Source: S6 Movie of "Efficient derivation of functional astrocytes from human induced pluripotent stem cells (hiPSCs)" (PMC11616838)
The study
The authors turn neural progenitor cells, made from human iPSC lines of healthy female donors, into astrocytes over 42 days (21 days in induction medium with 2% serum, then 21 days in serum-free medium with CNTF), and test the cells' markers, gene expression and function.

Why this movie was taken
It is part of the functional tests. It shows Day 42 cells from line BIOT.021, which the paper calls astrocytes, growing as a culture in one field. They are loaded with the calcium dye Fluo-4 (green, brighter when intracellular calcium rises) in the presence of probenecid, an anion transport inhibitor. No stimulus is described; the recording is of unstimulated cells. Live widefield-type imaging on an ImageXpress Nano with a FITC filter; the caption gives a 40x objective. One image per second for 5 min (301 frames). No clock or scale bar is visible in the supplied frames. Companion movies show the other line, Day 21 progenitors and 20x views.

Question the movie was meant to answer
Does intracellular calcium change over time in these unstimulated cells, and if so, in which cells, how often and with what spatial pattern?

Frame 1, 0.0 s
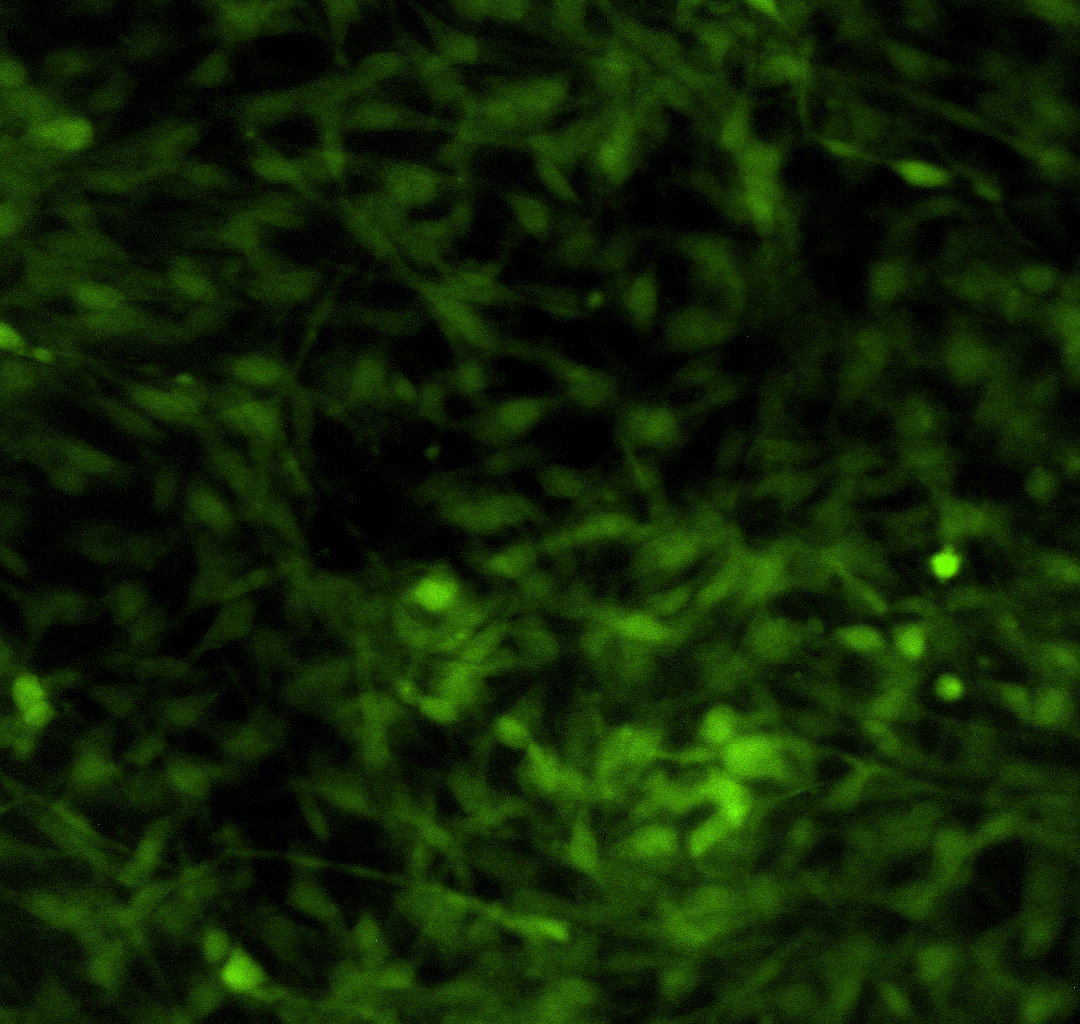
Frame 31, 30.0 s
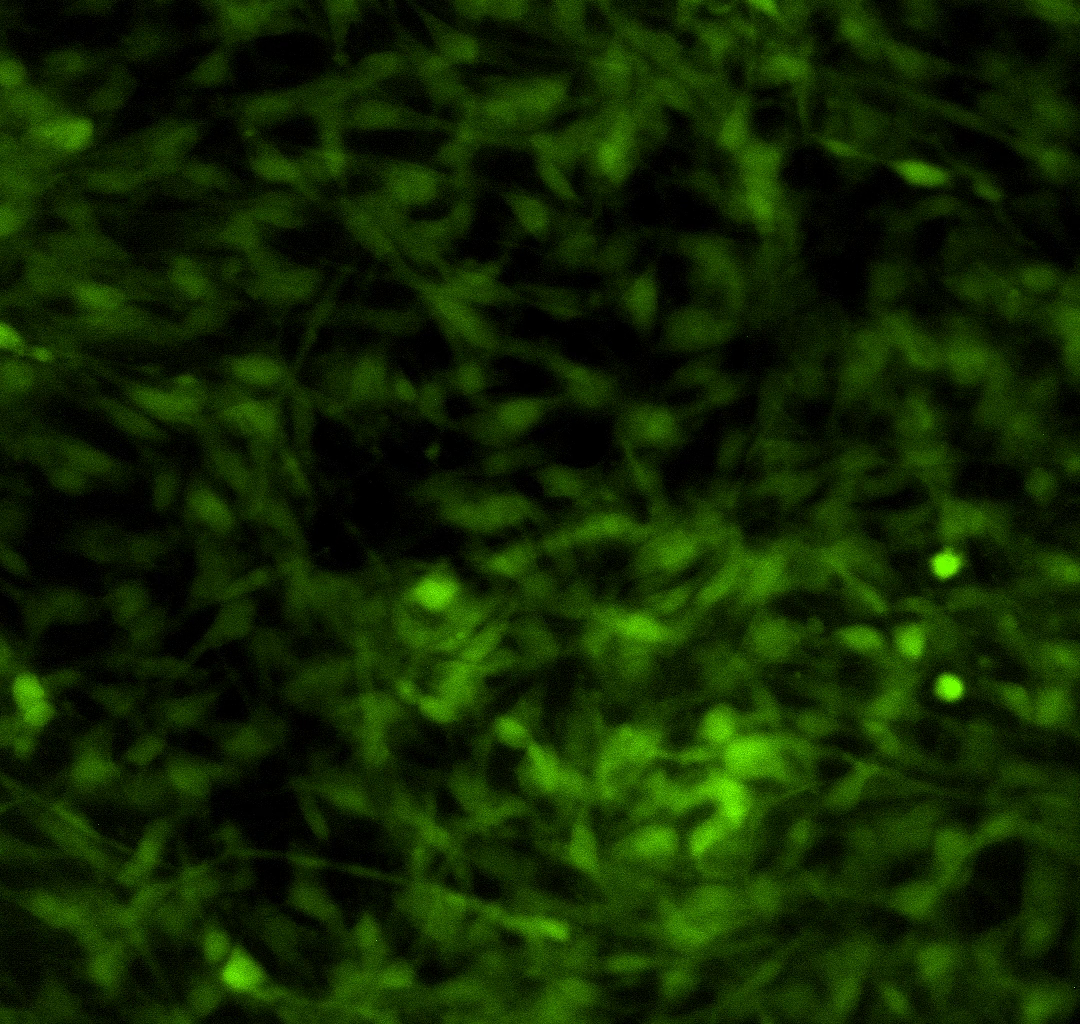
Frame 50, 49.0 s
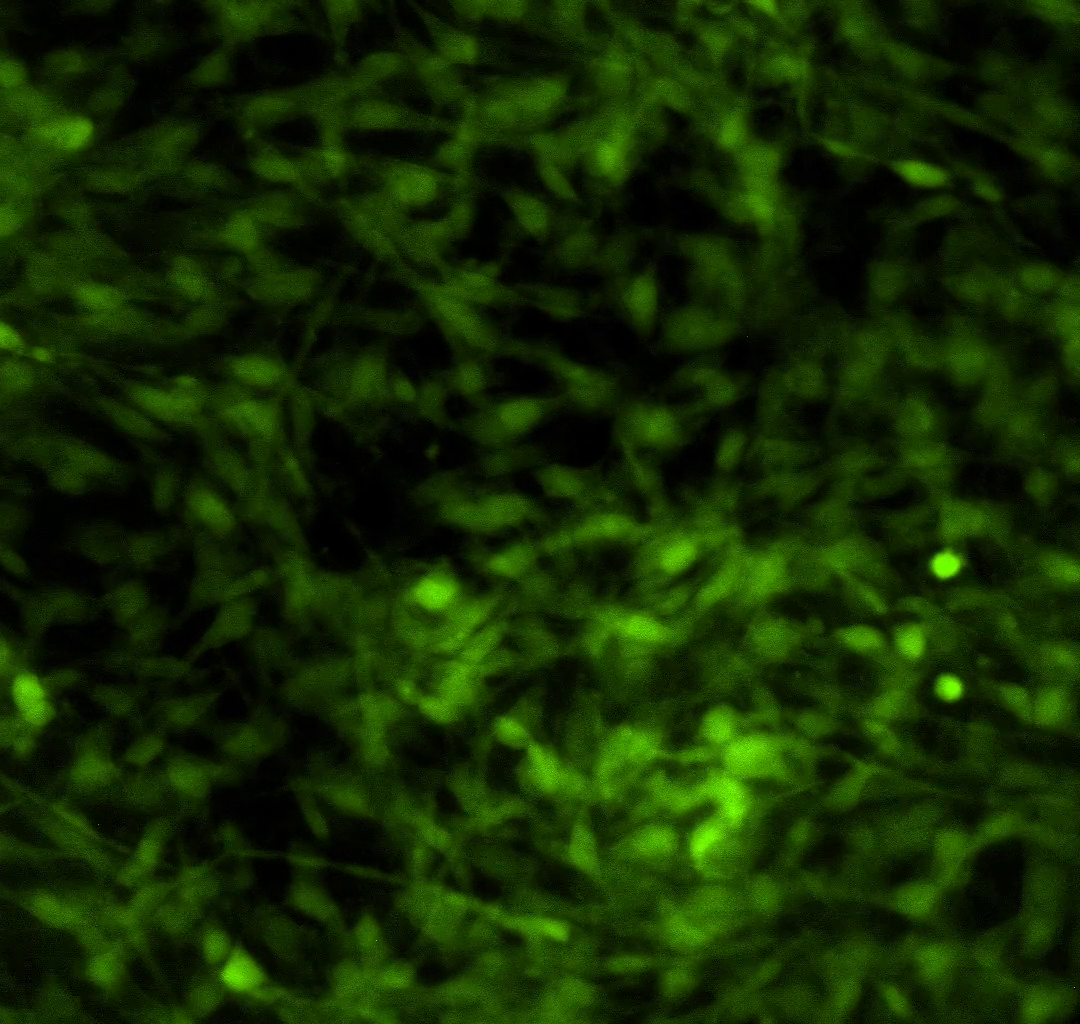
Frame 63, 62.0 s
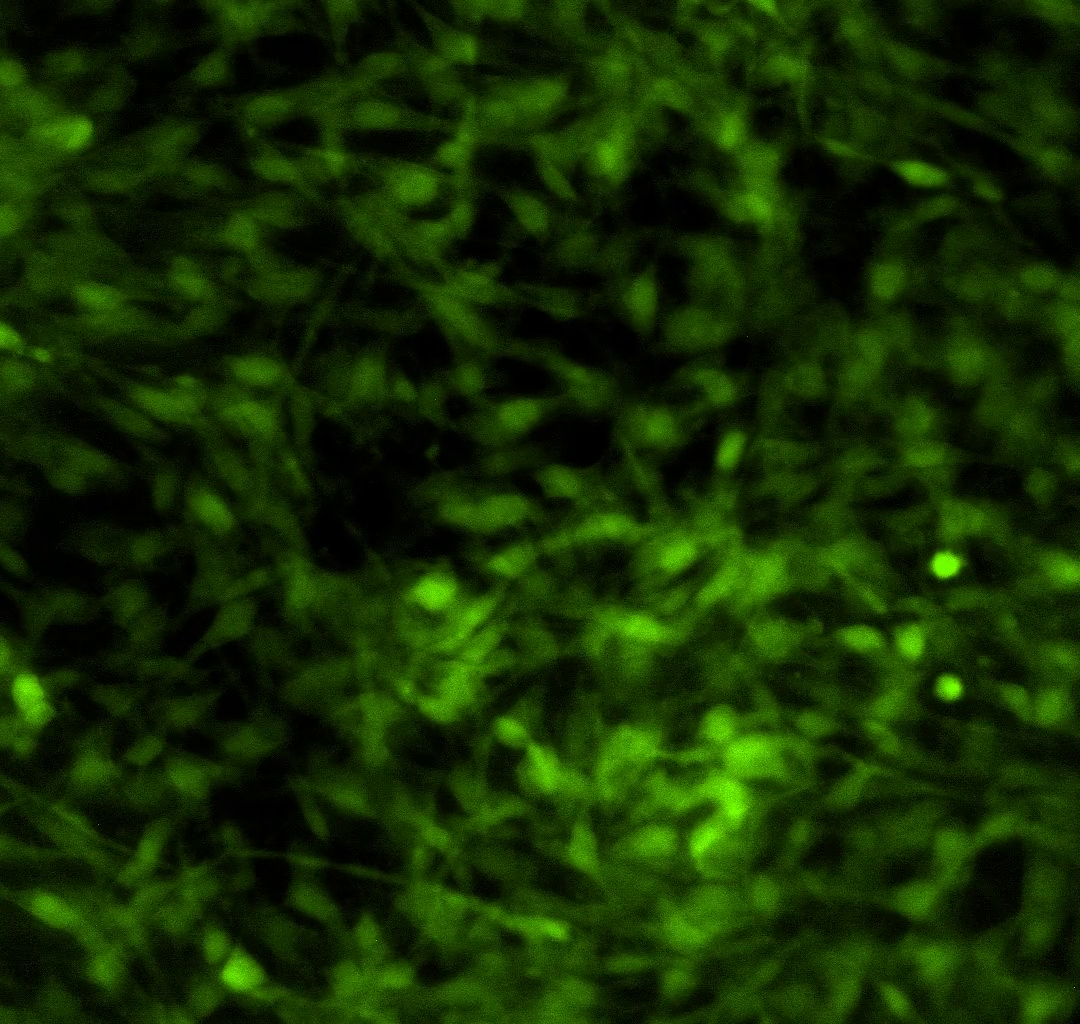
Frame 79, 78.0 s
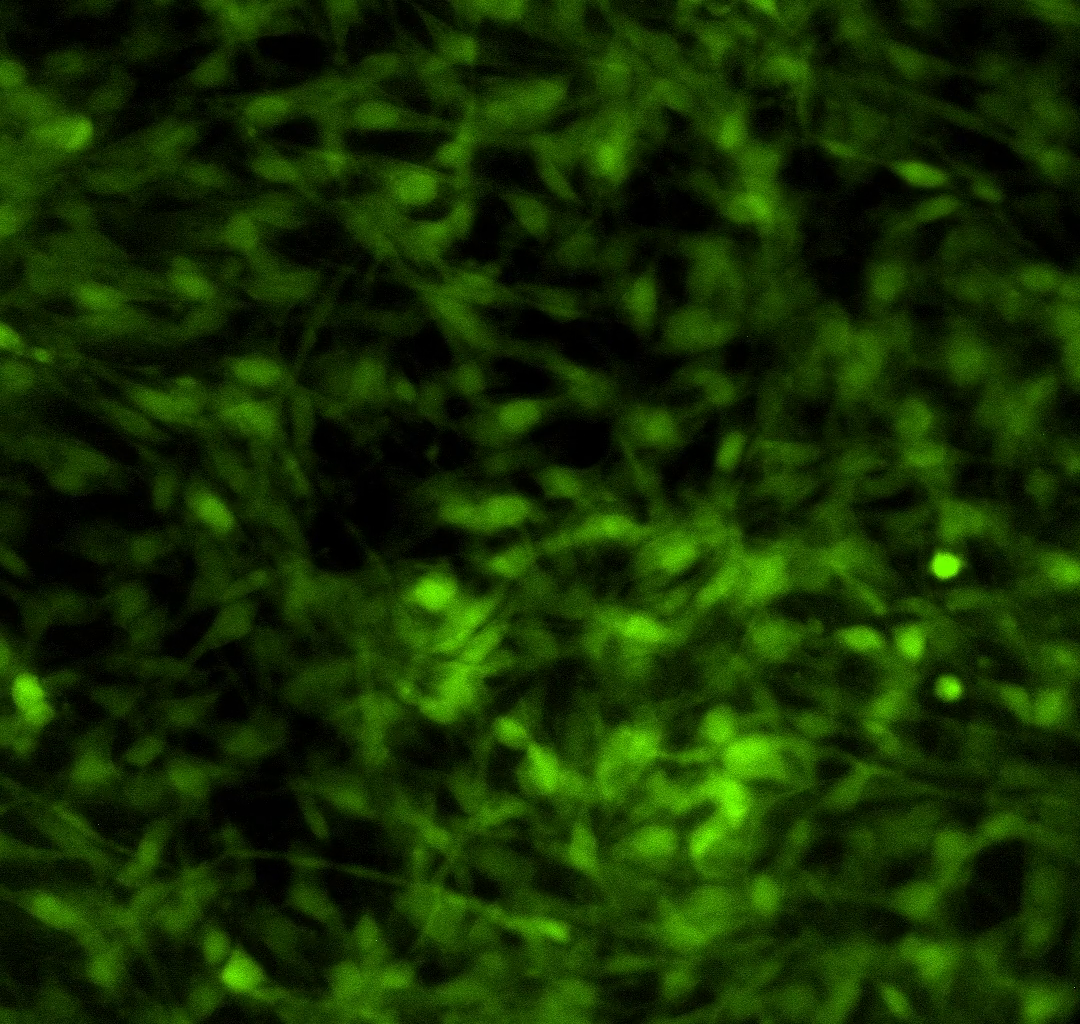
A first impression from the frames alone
Slow, reversible calcium elevation shared by most cells, with a ragged regional delay. Frames: most somata brighten over about two minutes and then partly recede; the notes' measurements put the median at about +45% near 125-140 s and +14% at 300 s, with half-rise from about 60 s at the upper right to about 105 s farthest away. Inference: this is much slower than a usual intercellular calcium wave and could be a diffusing signal (ATP, glutamate, potassium), a response to plate handling or light, or temperature change. Uneven focus drift remains a serious alternative. Companion fields reportedly only drift upward, so the hump is unusual.

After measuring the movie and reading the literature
Whole culture brightens, then dims, during recording
In one recording of human stem-cell-derived astrocytes, 278 of 296 measured cells were at least a tenth brighter with the calcium dye after about two minutes and most then dimmed, with no travelling wave seen and the cause untested.

The cause cannot be tested here: there is no dark start, light-dose series, calcium-insensitive dye or second recording of this well.

What is seen is solid. In S6, 278 of 296 measured somata were more than 10% brighter at 130 s than at the start (267 of 296 after subtracting local background), and 257 of 296 peaked between 60 and 240 s and then lost at least a quarter of the rise. The field mean climbs 44% and ends 9% above its start. Median soma brightness is +42% at 130 s and +15% at 295 s, probably inflated because black is clipped. Randomly timed transients, even when whole neighbourhoods are moved together, give at most about 0.25 of median-trace range; 0.40 is observed. The cells are not tightly synchronous: only 154 of 296 peak between 90 and 160 s.

Focus alone is unlikely. Fine contrast falls 8-10%, but simulated blur of that size lowers soma brightness by about 1.5% and leaves total light unchanged. A few very bright objects barely rise, which argues against a lamp change, although others do rise.

The regional delay is weak. Half-rise lengthens from 76 to 102 s with distance from the upper right, but a plane explains 2.4% of the variance, the upper-right quadrant peaks last, and timing is uncorrelated beyond 120 px after background correction. An object that fades in the first 50 s sits near the early region, and half-rise lengthens from 84 to 113 s away from it. That was found after looking, and distance from the field centre gives a similar, weaker trend, so a source and the illumination pattern cannot be separated.

None of the five companion movies has this population hump; four of five drift upward by the end and S3 is nearly flat. In both lines the 40x movie rose more than the 20x one by 130 s, as light dose would predict, but with one movie per condition. S5, also 40x, hardly falls, and S1-S3 dip first, which counts against one simple light effect.

The paper calls the activity spontaneous and does not report the hump; Fig 5D shows one region on a flat baseline. The nearest known result is a slow Fluo-4 rise in 46 of 47 human Müller glia under pulsed blue light, with pulses at least 100 times longer.

My inference is a real, mostly cellular response, probably calcium, to imaging or handling. Its value is a caution: in this movie, 'spontaneous' activity rides on a moving baseline.

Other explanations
1. Genuine spontaneous network elevation or diffusing ATP, glutamate or potassium (about 18%). For: small non-random spatial order; an object fading in the first 50 s lies near the early region, so release from a dying cell is conceivable. Against: post hoc choice, rho 0.22, no front, unstable origin, no timing correlation beyond 120 px after subtraction. Two other fading bright objects do worse or nothing: rho 0.10-0.12 at right and 0.01 at (592,432).
2. Dye chemistry: continued de-esterification plus bleaching and leak (about 10%). For: no wash is described; bright cells lose signal late. Against: rise within 2 min after 60 min loading; late slopes from -0.39 to +0.05 %/s across cells.
3. Focus drift alone (about 6%). For: contrast falls 8-10%, partly recovering. Against: field light rises 44%; simulated blur of that size lowers soma brightness; blur terms barely improve a gain-plus-offset fit (11.98 to 11.49).
4. Lamp, exposure or display gain (about 6%). For: the first SVD component carries 83% of dF/F energy. Against: some bright objects barely rise; ratios and times differ between neighbours.
'Much slower than a usual wave' describes the time course only. With no front and no scale bar, no speed is claimed.

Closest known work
Nearest, opened: PMC3209432, human Müller glial line MIO-M1, Fluo-4, 480 nm light once per second. Same: dye, rate, nearly all cells (46 of 47), slow rise over minutes. Differs: retinal glial line, 500 ms pulses, maximum at 3-4 min, usually sustained for 10 min. Left as new: only an uncontrolled, faster and partly reversing example in one iPSC-astrocyte field, with the light link untested.
PMC5640625 (opened): mechanically evoked astrocyte calcium waves, 9-23 µm/s, maximum area by 24 s. Same: calcium rise across cultured astrocytes. Differs: known source and front.
PMC2835761 (opened): argues that Fluo-4 itself induces spontaneous-looking spikes, mostly in suprachiasmatic neurons. Same: dye and caution. Differs: spikes, not a culture-wide hump.
Abstract openings only: PMC6706981 (chick Müller glia, opsins and blue-light responses); PMC6751372 and PMC6946540 (blue light alone alters gene expression in cortical cultures).

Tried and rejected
Drift, duplicates, saturation. Gain plus offset and blur terms as a full account. Simulated blur. Independent and neighbourhood-shifted random transients. Plane or point-origin wave: significant but small and unstable. Four fading or bright objects as source: one post hoc lead, not established. Centre-weighted amplitude: not significant at 90 and 130 s after subtraction, although centre-weighted timing is weakly present. Matching Fig 5D to this movie: at chance. The first half-rise script failed; corrected in checks. Searches for excitation light raising calcium in brain astrocytes found nothing closer.

